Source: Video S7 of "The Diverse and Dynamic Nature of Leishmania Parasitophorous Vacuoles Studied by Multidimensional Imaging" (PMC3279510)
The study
The authors film living mouse macrophages infected with amastigotes of Leishmania major or L. amazonensis, and use 3D imaging to follow the vacuoles that house the parasites and the host cell's acidic vesicles.

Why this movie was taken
It follows L. major in bone marrow-derived macrophages. Amastigotes express DsRed2 (red). Lysotracker (green), kept in the medium, accumulates in acidic compartments, including the host's small acidic vesicles. Images are 3D reconstructions of z-stacks. Lettered sections: A, red and green merged, filming begun 3 h after infection; B–C, another recording, begun at 2 h; D–E, a third, begun at 48 h with shorter intervals between stacks. In C, and apparently in E, software draws a surface around a selected Lysotracker-positive region, coloured by its volume from cyan (smaller) to magenta (larger). The sections are separate recordings, so the printed clock does not run continuously through the file. Scale bar 5 µm in the frames seen.

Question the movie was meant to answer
Where is the Lysotracker signal relative to the amastigotes, and do its position and volume change over time, including if a parasite divides?

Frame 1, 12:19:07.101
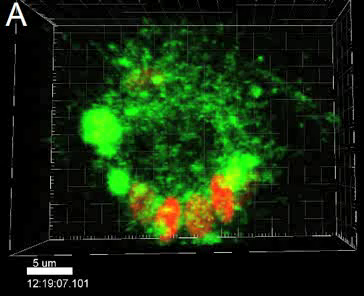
This macrophage is digestively active and already carries several *L. major* amastigotes. Its endosomes and lysosomes pump in protons, and Lysotracker, a weak base, becomes trapped wherever the lumen is acidic. Macrophages normally deliver ingested particles to such compartments for degradation, but amastigotes survive in a vacuole that acquires lysosomal features. In other work, *L. major* usually occupies tight vacuoles holding one or a few parasites, unlike the roomy shared vacuoles of *L. amazonensis*.

Here at least four DsRed2-expressing amastigotes, each roughly 3 by 5 µm, line one side of the cell, with a fainter DsRed2 patch on the opposite side. They sit as separate bodies with no wide space around them, consistent with tight individual vacuoles, though the membranes are unlabelled. Fine acidic vesicles fill the cytoplasm around a Lysotracker-poor centre, probably the nucleus. Acid is also concentrated in a few far larger bodies: one abuts and partly overlaps an amastigote, while two others, about 3 to 5 µm across, lack obvious DsRed2. These could be enlarged lysosomes, or vacuoles whose parasite has died or lost its signal; one frame cannot decide. Overlap in this projection may also be parasites and vesicles stacked in depth.

The recording will test whether these large acidic bodies stay with particular parasites, move, or change volume.

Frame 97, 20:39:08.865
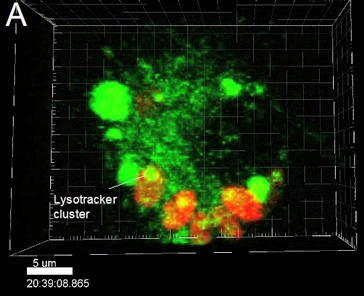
Several amastigotes carry their own compact acidic cluster, and it travels with them. Over more than eight hours, the parasite now marked keeps a Lysotracker spot at its inner pole as it shifts along the cell margin, and the faint DsRed2 body across the cell keeps one at its edge. Such lasting co-movement weakens the idea of chance overlap in depth. The cluster could be the parasite's own lysosome-like organelles or an acidic pocket of its tight vacuole; without a membrane label, these cannot be separated.

The large DsRed2-free acidic bodies touch around 14:00 to 14:30 but separate again, so they look like stable compartments that contact without lasting fusion. The one beside the bright amastigote becomes more compact but stays next to it. Part of that change is probably loss of an adjoining acidic lobe: by 13:39 a separate acidic body lies farther along the nuclear edge, and one continues round it to the opposite side.

Between 13:09 and 13:39 the middle parasite gives way to two smaller bodies that stay distinct afterwards, through division or by two overlapping parasites separating. The host also reorganises: its fine acidic vesicles crowd toward one side as the Lysotracker-poor zone, probably the nucleus, becomes eccentric.

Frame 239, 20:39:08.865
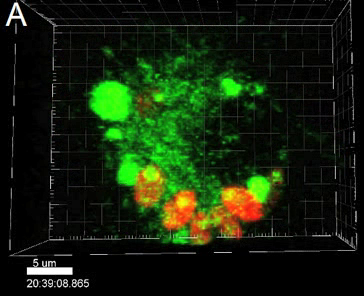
No biological time passes here: the recording is held at one instant, and host, parasites and acidic compartments are unchanged. It gives a baseline for division, because the authors single out two neighbouring amastigotes as "division-prone", the one with the marked Lysotracker cluster and the brighter DsRed2 parasite next to it.

Each is still a single, undivided body of roughly 3 by 4 µm with one dominant acidic cluster near the pole facing the cell interior, and neither has a visible cleft. *Leishmania* is known to divide lengthwise after duplicating its nucleus, kinetoplast and flagellum, none of which is labelled here. If the cluster is the parasite's own lysosome-like compartment, it should probably split or be rebuilt so that each daughter has one; if it is a pocket of the host vacuole, it could stay whole or go to one side. Whether one cluster becomes two as these parasites divide would help weigh these options, though a pocket could split too.

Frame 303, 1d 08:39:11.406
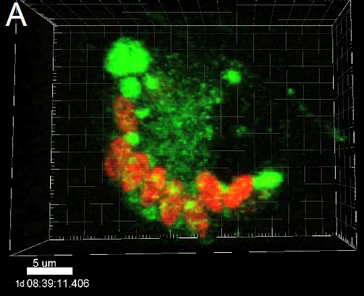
Three amastigotes divide in this twelve-hour interval, so eight DsRed2-positive bodies now line the margin where there had been five, besides the faint ones. The parasite by the large acidic body on the nuclear side goes first, single at 00:09 and two-lobed by 00:59. The two "division-prone" neighbours round up and widen; the brighter is cleft by 04:49 and the outermost by 05:29, and both are distinct pairs by 06:19. The side-by-side daughters fit lengthwise fission, and those of the outermost pair then move apart, probably as their tight vacuole is partitioned.

The polar acidic clusters change before fission. In the brighter neighbour the spot fades from 02:29 and is no longer distinct when the cleft appears. In the outermost parasite it shifts from overlapping DsRed2 to lying just outside the inner pole by 00:59, and one such spot remains, ending at the junction between the daughters. The second spot, beside the end daughter by 07:49, seems to be a vesicle that had lain near the host's largest acidic body, so the cluster need not have split, though intervals of 30 to 50 minutes leave identities uncertain. A single spot outside the parasite fits a vacuolar pocket or docked host vesicle better than a parasite organelle. The large acidic bodies do not divide: each stays beside just one daughter, suggesting separate host compartments docked at the parasite's vacuole.

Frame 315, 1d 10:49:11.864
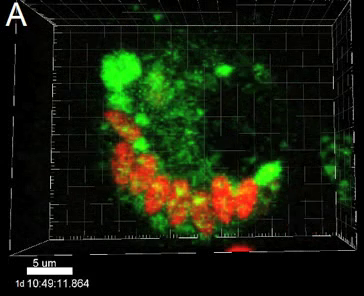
After their burst of division the amastigotes are quiet: over about two hours none of the eight marginal bodies splits, and the daughters remain side by side along the host's edge. The outermost pair keeps its two small acidic spots: one stays wedged on the inner side of the junction between the daughters, while the other lies beside the end daughter, at times with a slight gap between them. The junction spot's steadiness fits acidic vacuole fluid held between separating daughters or a firmly docked vesicle; the looser one looks more like a host vesicle. The large acidic body still docks on the outer daughter of the brightest pair, tilting with it, so that attachment withstands small shifts of the cell.

At 09:19 and 10:09 a much brighter, rounder DsRed2 body, about 5–6 µm across, lies beside the host, beyond its row of parasites. It has no visible Lysotracker cluster, and by 10:49 it has almost left the imaged volume. It is probably a free or loosely attached parasite drifting past, perhaps swollen or changing form, though an unlabelled neighbouring cell could carry it. Acidic vesicles also appear at the field edge at 10:49, probably in a neighbouring cell. Nothing shows the bright parasite leaving this host or being taken up.

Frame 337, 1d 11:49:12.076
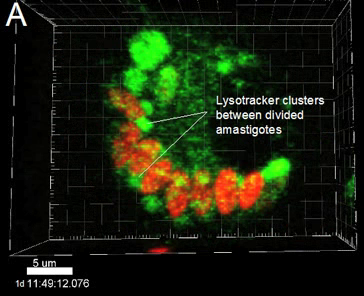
The macrophage reshapes over this hour while its parasite load stays the same: the eight marginal amastigotes do not divide again. The host's large DsRed2-free acidic body swings a few micrometres inward with the end of the parasite row and lies against the smaller one beside it, though the two remain recognisable. The bright pair keeps its docked acidic body.

Two acidic clusters, now marked by the authors as lying "between divided amastigotes", occupy junctions, one on the inner side of the row and one on its outer side. The inner one is the spot that has sat between the outermost daughters since they separated. These could be acidic vacuole fluid left between separating daughters, or host vesicles docked there. By contrast, two middle amastigotes have Lysotracker overlapping DsRed2 at their inner poles, which better fits the parasites' own compartments, if not stacked in depth.

The faint DsRed2 body across the cell now looks strongly Lysotracker-positive, its acidic area nearly twice that at 10:49. It may be a parasite being degraded, though a change in depth or orientation is possible.

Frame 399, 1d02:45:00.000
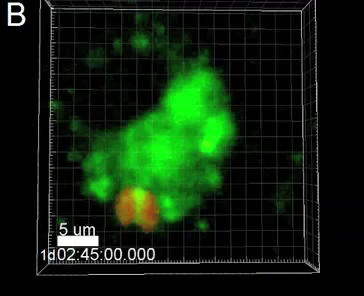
This is a different macrophage, filmed from 2 h after infection, so its differences from the first cell are not changes over time; the first recording simply ended, held at one instant.

This host carries one obvious parasite site at its edge: two DsRed2-positive lobes, each roughly 2.5 by 4.5 µm, lying side by side. They could be an amastigote late in lengthwise fission, two fresh daughters, or two neighbours pressed together. Lysotracker is strongest between their inner ends and continues as a fainter streak along the seam. That resembles the junctional clusters in the first cell and fits acidic vacuole fluid between the parasites, though paired parasite organelles or a host vesicle stacked in depth remain possible.

The host's acidic compartments merge into a broad mass with several brighter regions several micrometres across, probably crowded or enlarged lysosomes that this reconstruction cannot separate. One has a slight DsRed2 tint, possibly a degraded parasite or just signal overlap.

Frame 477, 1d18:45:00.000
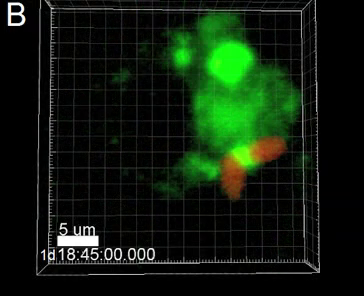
The two parasite lobes separate like daughters finishing lengthwise fission, yet remain linked by one acidic compartment. They stay side by side until about 09:45, then splay like an opening hinge between 10:30 and 11:45. By 18:45 their outer ends point well apart and a Lysotracker-positive body about 3 µm across fills the gap between their inner ends. It stays single while the DsRed2 bodies diverge, which favours a shared pocket of vacuole or a docked host vesicle over one organelle per parasite, although two touching organelles could blur together. Neither lobe divides again in these 16 hours.

The acidic body with the DsRed2 tint brightens and enlarges from about 07:30, rounding from roughly 2 by 4.5 µm to about 4.5 by 5.5 µm by 16:15, then is slightly smaller at 18:45. Its tint travels with it, so chance overlap is less likely; it is probably a lysosome-rich phagosome holding a degraded parasite. It grows just after the neighbouring acidic mass fades, so fusion with other lysosomes may feed it, though no fusion is seen. The host's other acidic vesicles crowd to one side of a round, Lysotracker-poor zone, probably the nucleus.

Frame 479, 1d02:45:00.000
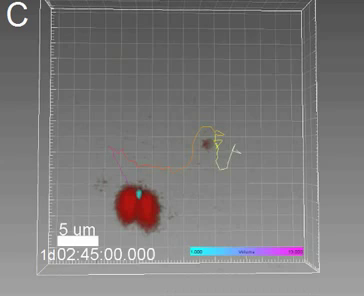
This is the same parasite pair back at the start of its recording, so the lobes have not closed up again. With the host's acidic vesicles removed from view, two full-sized DsRed2 bodies meet along a seam with a notch at their outer ends, fitting late lengthwise fission or two fresh daughters. The selected acidic compartment is a single small surface about 1 µm long, wedged between their inner ends and near the bottom of the volume scale (1 to 13, presumably µm³). It is far smaller than the 3 µm body seen there at 18:45, so it probably gains acidic content by vesicle fusion or fluid uptake, though the surface depends on the chosen threshold.

The drawn track, apparently covering the whole recording, ends roughly 13 µm away, where the splayed pair later lies; parasites and compartment therefore travel together, perhaps carried by the host. A faint separate DsRed2 spot remains, probably the suspected degraded parasite.

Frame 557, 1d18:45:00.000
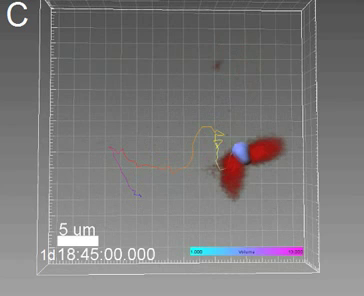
The parasite pair keeps one acidic compartment throughout these 16 hours, but its measured volume rises and falls. From about 1 µm³ it is still only 3–4 at 05:30, jumps to roughly 8 by 06:00 and reaches 10–11 between 08:00 and 09:15. It falls to about 5–6 at 10:30, just as the lobes begin to hinge apart around it, then stays at 11–13 from 11:45 to 16:15. Between 16:45 and 17:15 it drops from about 11 to 5 and ends near 6.

The first dip and recovery could reflect membrane or fluid loss followed by fusion with host vesicles, or pH changes and neighbouring vesicles included by the threshold. The final halving is less convincing biologically: the drawn surface looks no smaller, the raw Lysotracker area between the lobes had fallen by only about a fifth, and DsRed2 area falls at the same step, so depth, bleaching or threshold probably contribute.

The compartment neither splits nor follows one lobe, favouring a shared vacuolar pocket or docked host vesicle. The faint DsRed2 spot shares much of the pair's early travel, so host movement or drift probably explains part of the track.

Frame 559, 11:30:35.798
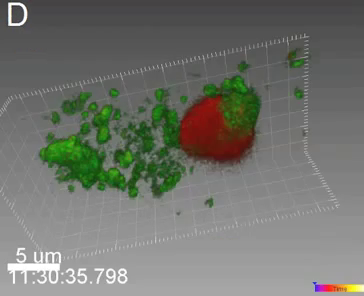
This is a third macrophage, filmed from 48 h after infection, so its differences from the previous pair are not changes over time. Two days in, the host still has many acidic compartments, and this parasite site persists beside them. The DsRed2 body is broad and rounded, about 6–7 µm across in this tilted view, against 3 by 5 µm for most earlier amastigotes. It could be one enlarged amastigote nearing division, or two pressed together or stacked in depth; no cleft is visible.

Lysotracker forms a cap about 4 µm across on one side of the parasite, with smaller acidic vesicles crowded against its edge. This lopsided pattern fits an acidic pocket of a tight vacuole, perhaps fed by host lysosomes, but a vesicle cluster lying in front of the parasite would look similar. Elsewhere the host's vesicles are mostly separate and about 1 µm wide, apart from a large cluster at the far side. The shorter intervals should help show whether vesicles join the cap or merely pass it.

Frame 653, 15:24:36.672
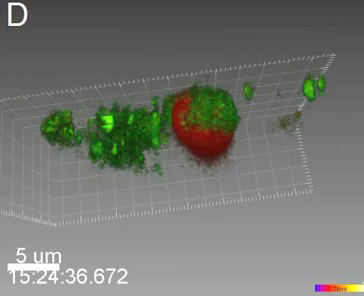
The parasite keeps its acidic cap for almost four hours, so vesicles drifting in front are a poor explanation. The DsRed2 body stays single, with no cleft, while the Lysotracker region spreads from about 4 µm to about 6–7 µm across by 14:03, nearly the parasite's full width in this view. Most of this precedes the later tilt of the view, which limits comparison of the last shapes. The vesicles crowding the cap's edge are no longer distinct by 12:45. They may have fused and added membrane and acid to a vacuolar pocket, but no fusion is seen, some vesicles lie just beyond the cap, and rotation of the parasite could expose more of it.

The host's other acidic vesicles reshuffle continually, probably by transport along microtubules, and the large distant cluster compacts to about 3 µm by 13:24. On the host's far side a second DsRed2 body with overlapping Lysotracker comes and goes: a thin sliver at 13:33 fades by 13:45, a larger body shows from 13:54 to 14:12, and it is gone by 14:24. Such repeated appearances fit a parasite or fragment with its own acidic region moving across the edge of the imaged volume, so its loss need not mean death.

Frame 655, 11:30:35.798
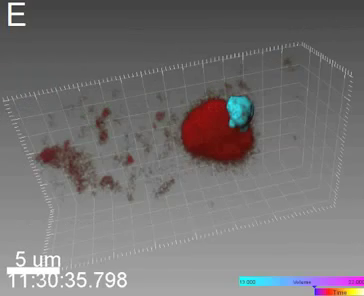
This is the third macrophage back at the start of its recording, so the acidic cap has not shrunk. With the host's acidic vesicles removed from view, the parasite site is one smooth DsRed2 body, roughly 6 by 7 µm. It shows no cleft, which favours a single enlarged amastigote, though tightly pressed parasites remain possible.

The selected acidic compartment is a compact, knobbly body about 2.5 by 3 µm lodged against one shoulder of the parasite, smaller than the 4 µm cap of raw Lysotracker, probably because the threshold leaves out dimmer signal. Its small bumps could be docked vesicles or threshold roughness. It lies near the low end of this section's scale (13 to 22, presumably µm³), so the same shade means a far larger compartment than in the earlier pair.

Faint DsRed2 patches, once hidden by Lysotracker, lie where the host's vesicles were, including the far cluster; they may be parasite debris in lysosomes, autofluorescence or signal bleed-through.

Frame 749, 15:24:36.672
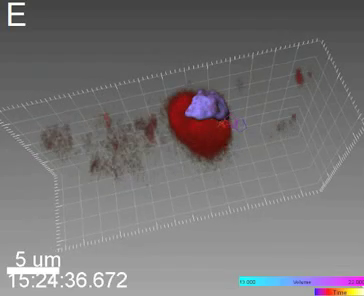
The parasite's acidic compartment enlarges overall but its measured volume is jumpy. It stays mostly near 13–16 for the first hour and a half, with brief highs of about 17 at 12:09 and 12:48, reaches about 19–20 by 13:57 to 14:12, peaks near 21 at 14:24 and ends around 18. Volume should not depend on the viewing angle, so turning of the parasite alone is a poorer explanation for the larger cap; its crescent outline near 14:00 is partly the tilted view.

Some single-step changes are probably segmentation rather than biology. The 14:24 peak includes a small projecting knob where a host vesicle lay against the cap; at 14:33 the knob is gone and the value dips to about 14, yet it is about 19 again at 14:39. The slower rise is the better evidence, and vesicle delivery exceeding membrane retrieval could drive it, though pH shifts remain possible. The touching vesicle may have docked briefly, but no fusion is seen.

The compartment stays single and attached to the same undivided parasite, its track a short tangle of a few micrometres, so swings in volume need neither division nor long travel. The extra DsRed2 body seen from 13:54 to 14:12 is cut flat at the volume's edge, supporting the idea that it crossed the imaged boundary.

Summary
Macrophages acidify their endosomes and lysosomes, which trap Lysotracker, yet *L. major* amastigotes persist among these compartments, and some divide. In the first cell (12:19 to 1d 11:49), separate parasites lined the host's margin, consistent with tight individual vacuoles. Several kept a compact acidic cluster at one side as they moved. Three divided, the first between 1d 00:09 and 00:59 and its two neighbours by 06:19, leaving eight marginal bodies; none divided afterwards. Large acidic bodies stayed docked near particular parasites or lay free of DsRed2.

In the second cell (1d 02:45 to 18:45), two lobes, probably finishing fission, hinged apart from about 10:30 around one acidic compartment. Its volume rose from about 1 to 10–11, fell to 5–6, held at 11–13, then dropped to about 6 (presumably µm³). In the third, 48 h after infection (11:30 to 15:24), one undivided parasite kept an acidic cap that rose from about 13–16 to 18–20, with jumps between stacks. Vesicle fusion and membrane retrieval could explain slower changes, but neither was seen.

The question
The movie answers partly. Lysotracker is mostly concentrated beside amastigotes, at one pole or between neighbours, rather than surrounding them evenly (12:19:07, 1d 08:39:11). It travels with the parasite, and its measured volume changes, as sections C and E show, including without division in E (11:30:35 to 15:24:36). Around division in A, one polar spot fades before fission; another moves just outside its parasite and apparently remains single, ending between the daughters, while a second spot seems to arrive from the host side. The large docked body stays with one daughter. In B–C, a single compartment remains between separating lobes (1d 18:45). This favours an acidic vacuolar pocket or docked host vesicle at these junctions, but without membrane or parasite-organelle markers the movie cannot decide. An earlier study found *L. major* amastigote vacuoles had no detectable Lysotracker, possibly because the space around the parasite is so small (PMC2998430), so even a parasite's tight vacuole could go unseen. Volumes also depend on threshold, pH and dye brightness: some abrupt steps, such as the dip at 14:33 in E and the final halving in C, are not matched by the raw signal.

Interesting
First, three neighbouring amastigotes divided within about six hours. Shared host conditions or similar parasite ages might align their cycles, but with one cell this is weak evidence. Timing divisions across many hosts and comparing them with randomised times would test it.

Second, a rounded acidic body in the second cell carried a DsRed2 tint and grew to about 4.5 by 5.5 µm. It may be a lysosome digesting a parasite while the nearby pair survives. In the same study's Video S5, macrophages given fixed *L. major* hold large, rounded, intensely Lysotracker-positive bodies with weak parasite signal, which supports this. I am fairly but not fully sure, since bleed-through could mimic the tint. Single-colour controls, LAMP1 labelling and a parasite viability reporter would help.

Third, the acidic cap sits on one side of the parasite and enlarges over tens of minutes. This could mark a preferred site for host vesicle delivery; a small vesicle touched it near 14:24. The lopsided position is fairly certain; its cause is not. Imaging LAMP1-tagged host membrane with a preloaded fluid marker and a ratiometric pH probe, with and without fusion inhibitors, could separate delivery from pH change.

